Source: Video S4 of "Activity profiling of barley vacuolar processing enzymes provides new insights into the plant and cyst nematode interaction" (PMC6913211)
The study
The authors follow vacuolar processing enzymes (legumains) in barley infected by the cereal cyst nematode Heterodera filipjevi. Because such enzymes can also make cyclotides (small cyclic peptides), they test what one cyclotide, kalata B1, does to the nematode's pre-parasitic second-stage juveniles.

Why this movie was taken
It shows an H. filipjevi juvenile in a liquid drop after 24 h in 250 µg/ml kalata B1 at room temperature. Companion movies show juveniles after 5 min in barley root extract, kalata B1 or sterile water. It is a single-panel transmitted-light view (bright field or DIC; not stated which for this movie). No stain or fluorescent marker is mentioned, so colour tints are not a reporter. Juveniles have a stylet, the mouth spear used to enter roots and feed. The view does not stay on one part of the body. No clock, label or scale bar is visible in the frames supplied; frame interval and playback speed are not stated, and many frames are repeats.

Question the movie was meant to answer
What do the juvenile's body, its internal contents and its movements look like after a day in kalata B1, and does anything change during filming?

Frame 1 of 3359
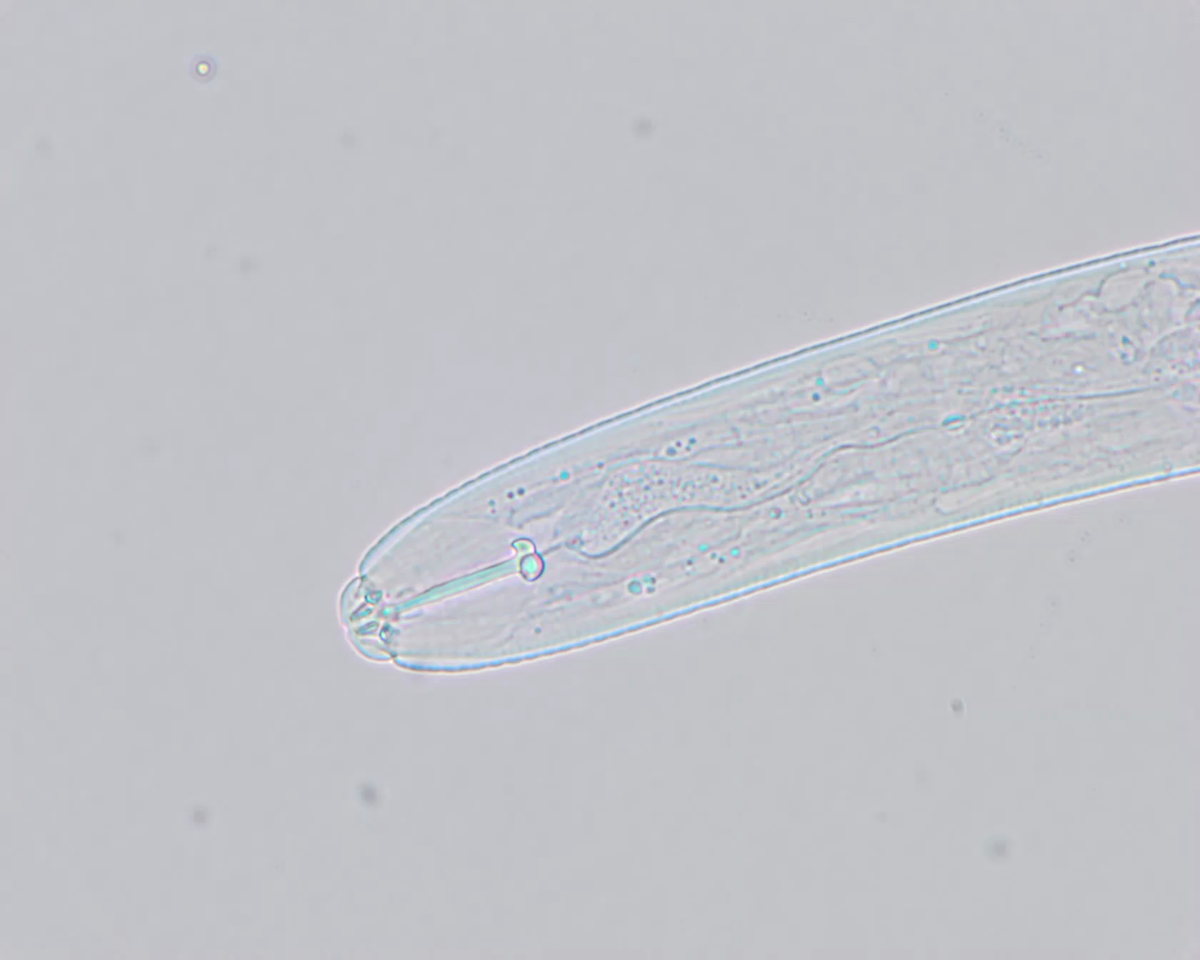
The system is the feeding and body-wall machinery of a pre-parasitic cyst nematode juvenile. Its head carries a hollow stylet ending in rounded knobs, where protractor muscles attach to thrust it forward. A cuticle-lined food canal runs back from it as a thin, winding line to the small refractile valve of the metacorpus, the muscular pump. In cyst nematodes generally, pharyngeal glands make secretory granules whose contents leave through the stylet during root invasion and feeding. The granules behind the knobs probably lie in the dorsal gland's ampulla, and those just behind the valve in the subventral gland extensions.

The experiment probes whether a day in kalata B1 damages this animal. Cyclotides are known to bind phosphatidylethanolamine-rich membranes and disrupt them, and they inhibit larval development and adult motility in gut nematodes of livestock (PMC3317112).

At this moment the front end is structurally preserved: the annulated cuticle is continuous, the stylet sits withdrawn in the head, and the canal and valve remain distinct. The body is about a quarter wider than that of the companion juvenile filmed after 5 min in water, although their stylets are nearly equal in length; it may be swollen or flattened under a coverslip, or simply a stouter individual. Scattered refractile droplets may be lipid reserves. Rounded, clear-looking compartments farther back could be vacuoles or normal gland and intestinal tissue; without a matched 24 h control, they cannot be called damage. One still frame cannot show whether the juvenile is alive, paralysed or merely resting.

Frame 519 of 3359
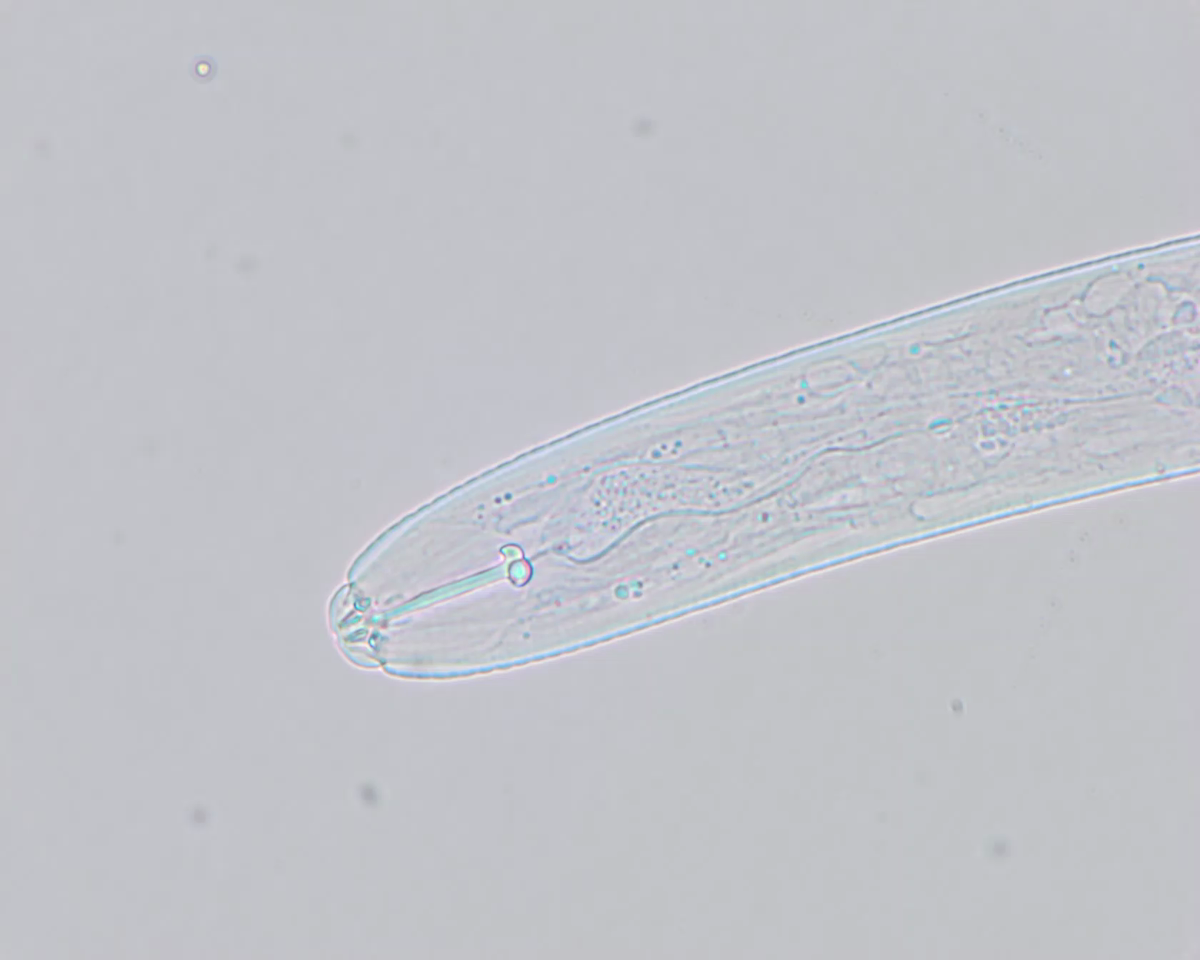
The juvenile advances very slowly head-first while its feeding apparatus stays idle. Its head and internal organs creep forward by less than a tenth of the stylet's length, steadily at first and then slowing almost to a stop, while nearby debris in the drop stays in place, so the animal rather than the stage is moving. Tissue farther back shifts slightly more than the head, which could reflect weak shortening of the front end by the longitudinal body-wall muscles or a slight tilt. There is no bending wave of the kind that drives nematode crawling, so passive drift or relaxation in the drop is equally plausible, and the creep does not prove the juvenile alive.

The stylet keeps its position relative to the lips, so the protractors have not thrust it in the frames seen, and the metacorpal valve shows no obvious pumping. The secretory granules look crisper and the clear compartments rounder, but a small focus change or body roll would explain this; it is not evidence of secretion or swelling. The cuticle remains continuous.

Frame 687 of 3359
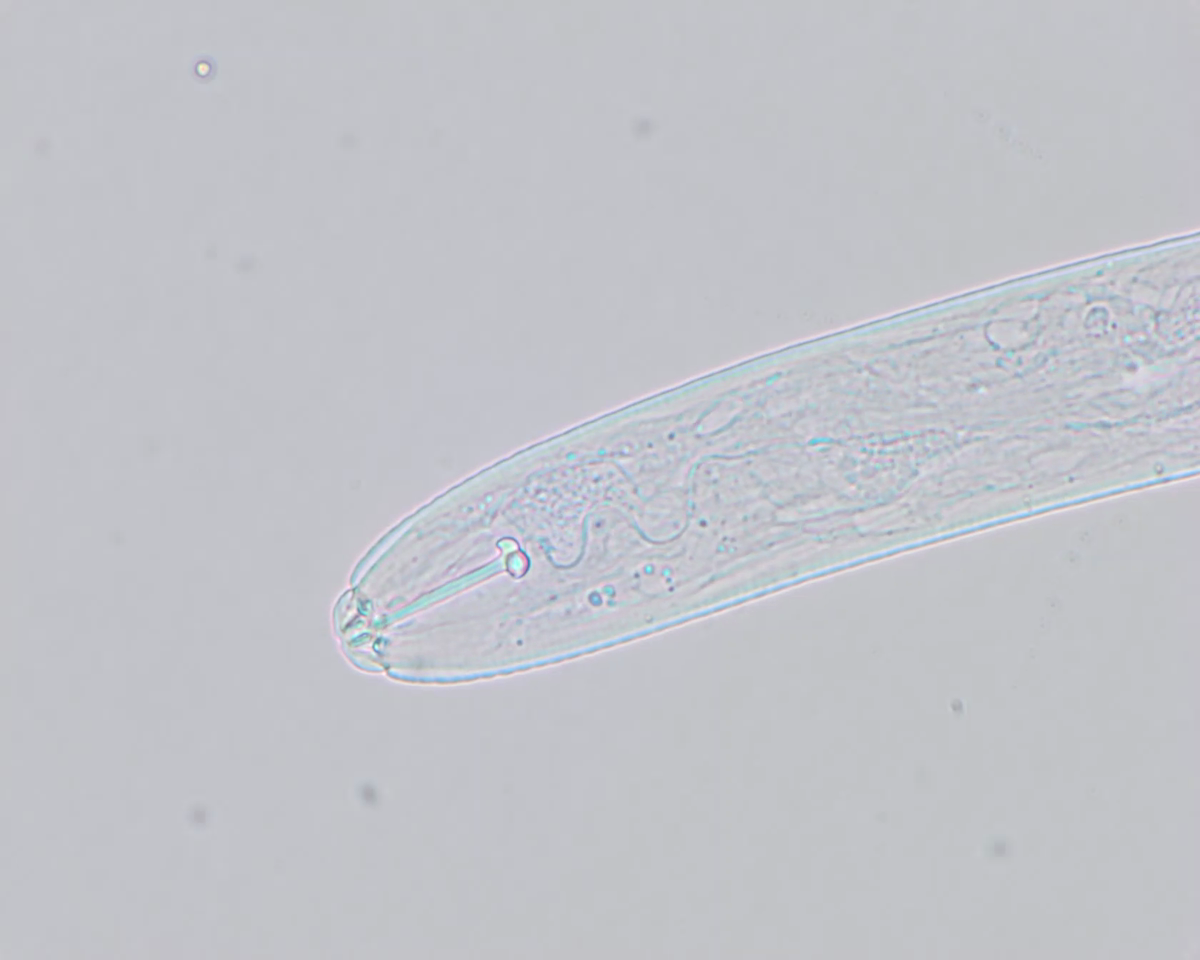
The juvenile's pharynx abruptly slides forward inside a nearly stationary head as its front end swells. After a long quiet phase, the body wall bulges outward around and behind the metacorpus, and the widening then spreads to the head, leaving most of the front about 4–5% wider. The metacorpal valve moves toward the stylet mostly in one fast step and then more slowly, shortening the knob-to-valve distance by about a quarter. The food canal's thin cuticular lining buckles into deep loops, so it bends rather than compresses. The anterior granules, presumed dorsal gland, crowd up behind the knobs, and clear compartments behind the metacorpus also move forward, so this is bulk displacement, not pumping.

The forward order of widening suggests fluid and organs driven headward under raised pressure from farther back. Contraction of longitudinal body-wall muscles there could do this, which would be the strongest sign so far of remaining muscle activity after kalata B1. Passive causes, such as coverslip pressure or water entry, remain possible, and a recording gap could exaggerate the speed. The stylet stays withdrawn and the cuticle looks continuous. The granules' blurrier look partly reflects a changed focal plane, so it shows neither discharge nor lysis.

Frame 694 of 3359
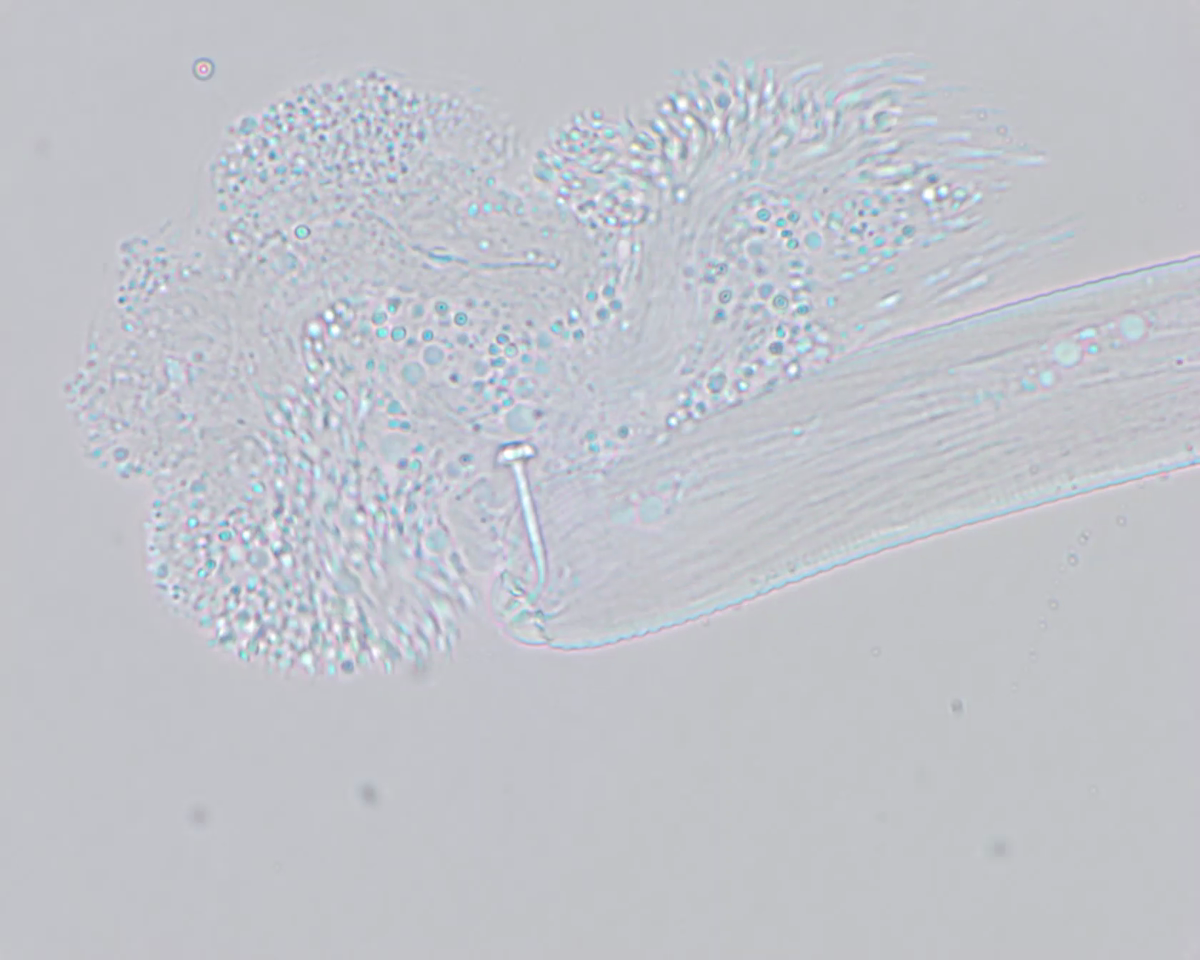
The juvenile bursts. Its body wall gives way along one side just behind the lips, and the pressurised body cavity empties into the drop. The opposite cuticle stays continuous and annulated. A lobed cloud of granules and refractile droplets, probably intestinal lipid plus gland and other cell contents, now surrounds the head, and streaked particles show it is still flowing. The stylet has swung sideways, its knobs out through the breach while its tip stays held in the head framework, so its muscles and pharynx no longer anchor it. The head recoils by about a stylet length, the trunk narrows by about an eighth, and the annules near the head lie roughly a fifth closer together, so the wall had been stretched and now springs back. The trunk loses its recognisable organs, leaving lengthwise striations, probably body-wall muscle or wrinkled cuticle.

The one transitional image superimposes the intact front and an already wide cloud, with no half-torn stage, so rupture was very fast or fell in a recording gap. The earlier swelling and forward slide of the pharynx now look more like rising pressure before failure than evidence of muscle activity. Kalata B1 may have weakened the wall, but osmotic swelling, which can rupture nematodes (PMC4874355), or coverslip compression could also burst it.

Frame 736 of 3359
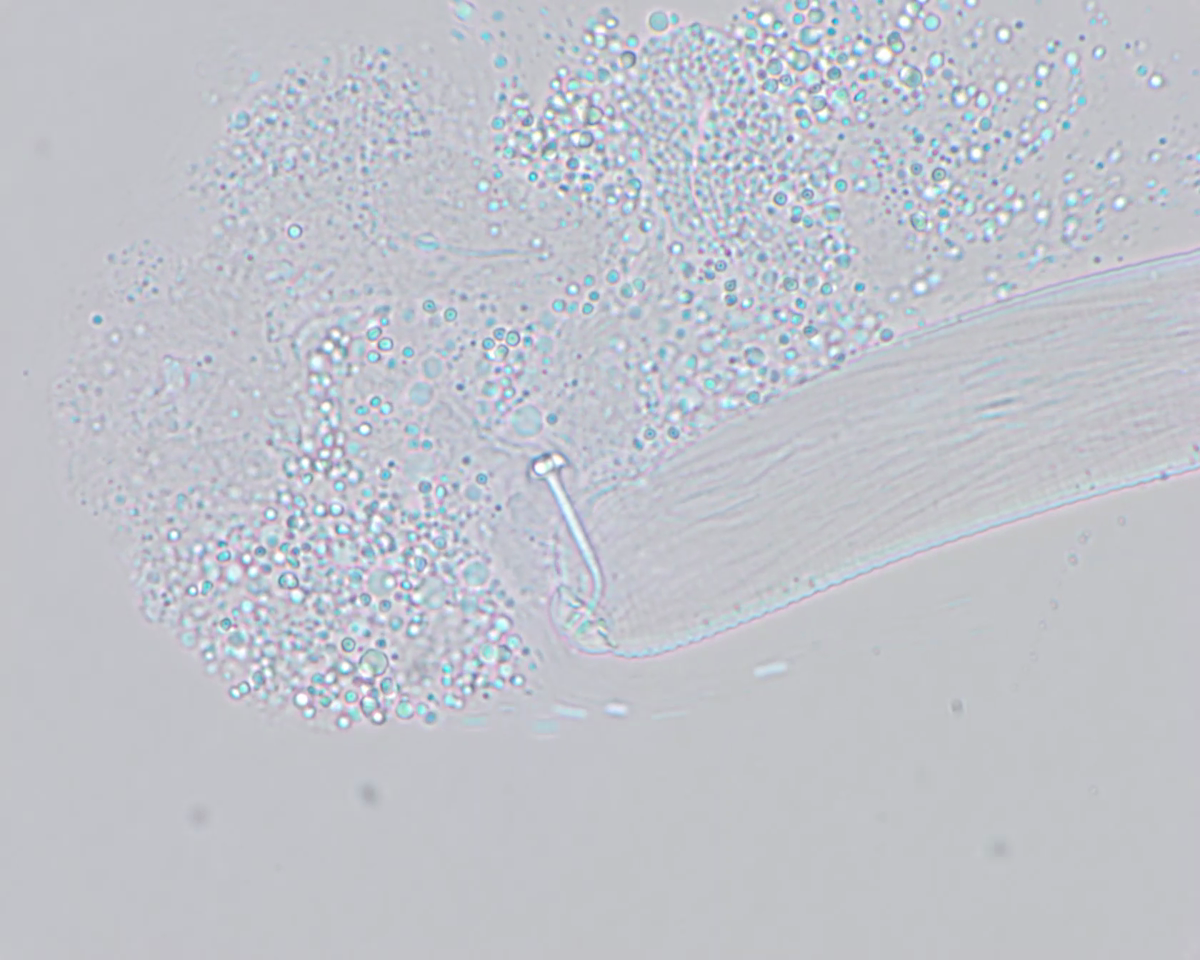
The burst juvenile keeps emptying, but outflow is slowing as its body pressure runs down. Droplets near the head that were smeared by fast flow now resolve as separate spheres, while the plume beside the trunk keeps spreading with new droplets and fine granules. The last large droplets inside the visible trunk disappear early on, leaving mainly lengthwise striations. A few droplets still streak around the lips and back along the intact side, so local currents persist.

The spheres keep smooth outlines in water, as expected of storage lipid, probably from the intestine. The outermost fine-granule lobes fade, through dispersal, focus change or possibly dissolution. A thin line in the cloud may be food-canal lining.

The head recoils by nearly another half stylet length while the knobs lag, tilting the stylet further. Elastic shortening of the cuticle or drag from the outflow could do this; nothing suggests coordinated muscle activity. The striated wall and stylet survive as the soft tissues scatter, but this cannot show whether kalata B1 caused the rupture.

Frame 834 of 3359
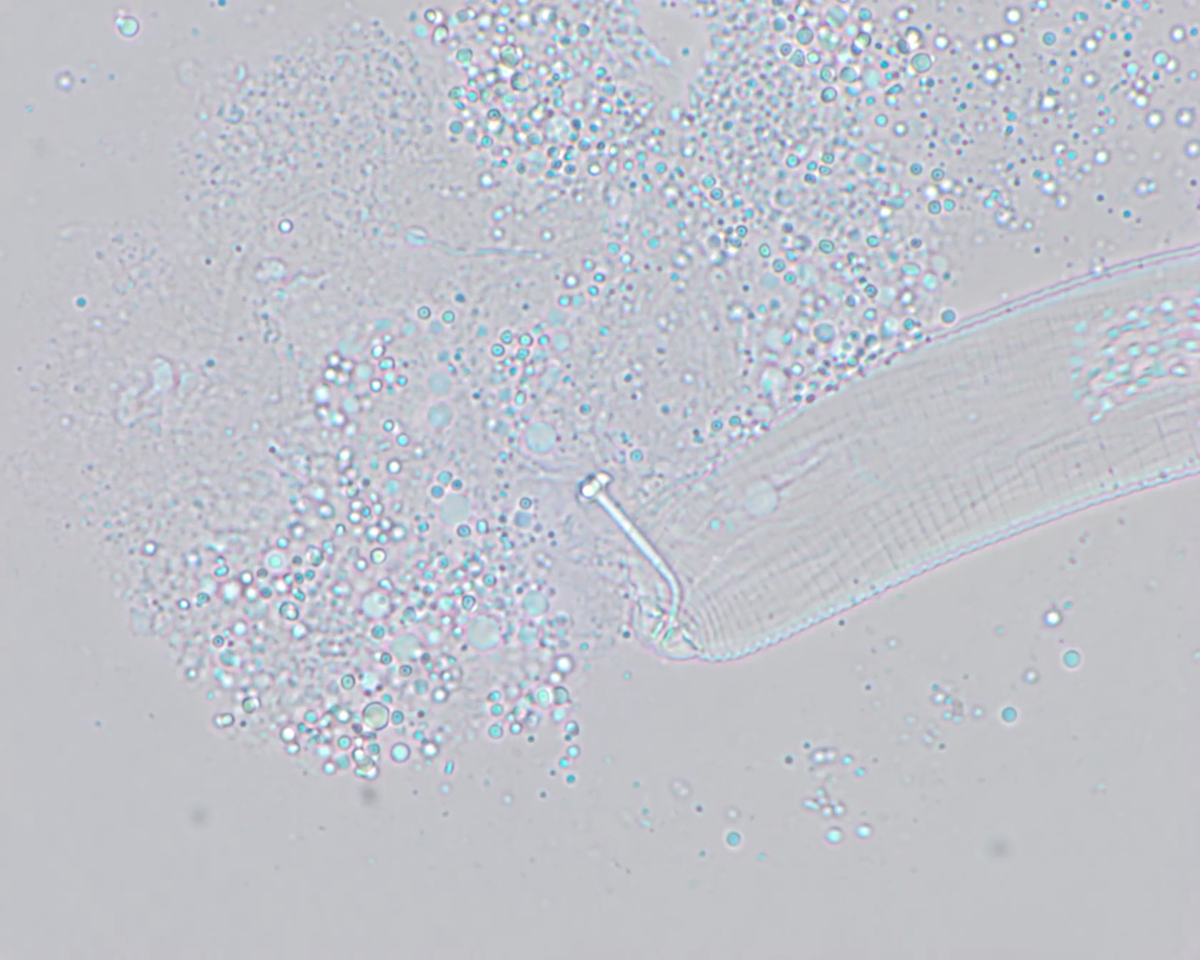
The burst juvenile empties in pulses rather than in one smooth decline. Early in the interval droplets beside the breach smear again as outflow surges, then flow weakens until most resolve as separate spheres. Near the end a packed mass of droplets, probably lipid-rich intestine, slides into the visible trunk from behind and advances toward the breach. This qualifies my earlier picture of pressure simply running down: only the front had emptied, and residual pressure or wall recoil is still pushing out contents from farther back.

The head recoils by roughly another half stylet length, mostly early, while the stylet tip stays held in the lips. Fine transverse rings now show behind them. They are cuticle annules brought into focus, and they lie about a tenth closer together than just after the burst, so the wall is still shortening elastically. Nothing resembles a muscle wave.

Outside, the fine-granule lobes spread and fade while the refractile droplets persist, consistent with lipid. More large pale spheres are visible, perhaps swollen vesicles or merged droplets, though focus could also reveal them.

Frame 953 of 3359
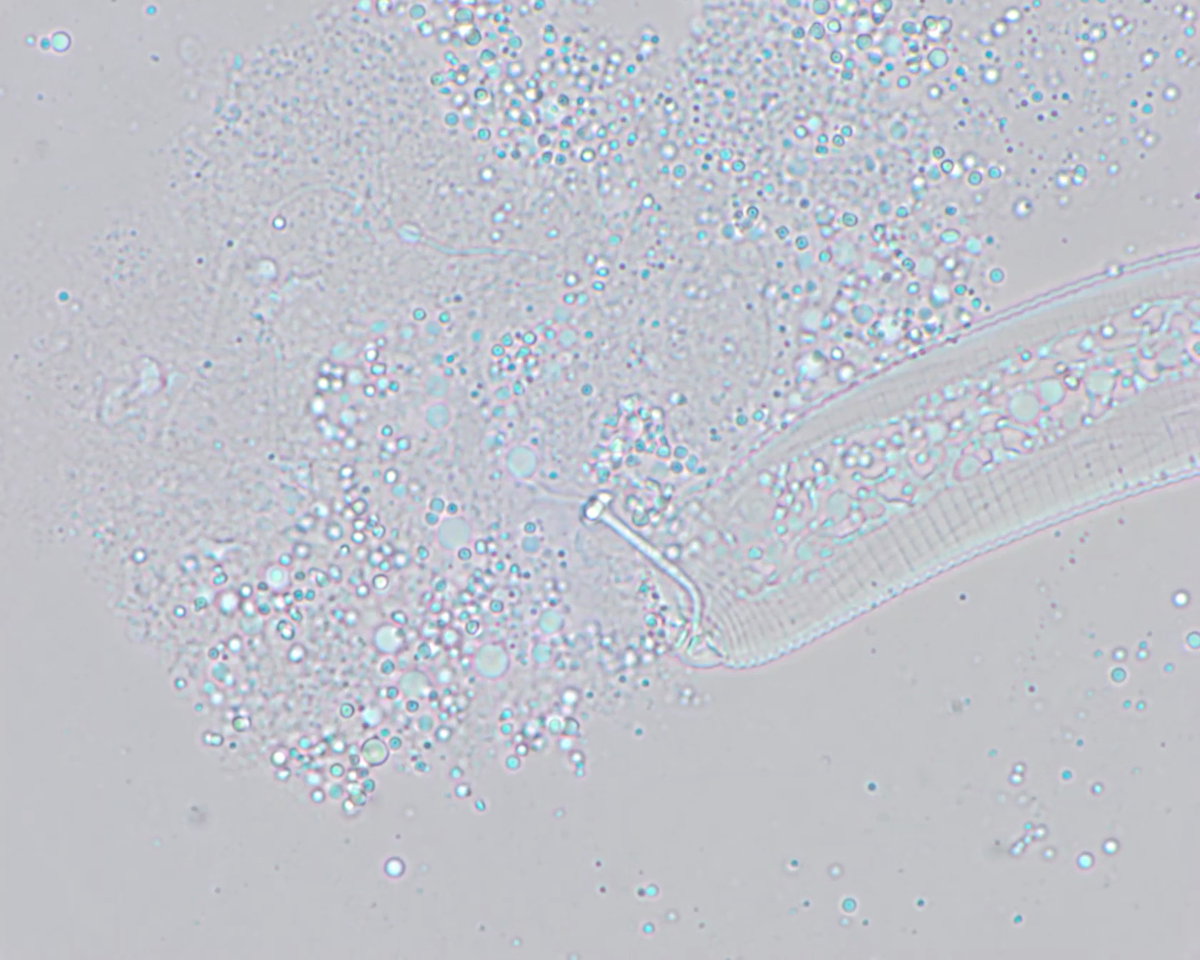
A second slug of the juvenile's insides, probably intestine, is driven through the emptied front and out of the breach, so pressure or wall recoil farther back is still working. The packed mass surges along the trunk, its droplets drawn into streaks, and a compact clump soon emerges beside the stylet knobs. Flow then slackens: the streaks resolve into spheres, and the clump loosens into separate droplets as more trickle out between the stylet shaft and lips.

The material in the trunk is not just free lipid. Rounded and irregular thin outlines enclose pale spaces among the droplets, probably distorted remnants of intestinal cells or vesicles; whether kalata B1 or the rupture itself broke them up cannot be told. The striated wall stays continuous around this central column, so soft tissue is moving past a surviving sheath.

The head recoils only about a fifth of a stylet length. The knobs lag behind the held tip, leaving the front of the stylet more curved, which fits passive drag rather than protractor action.

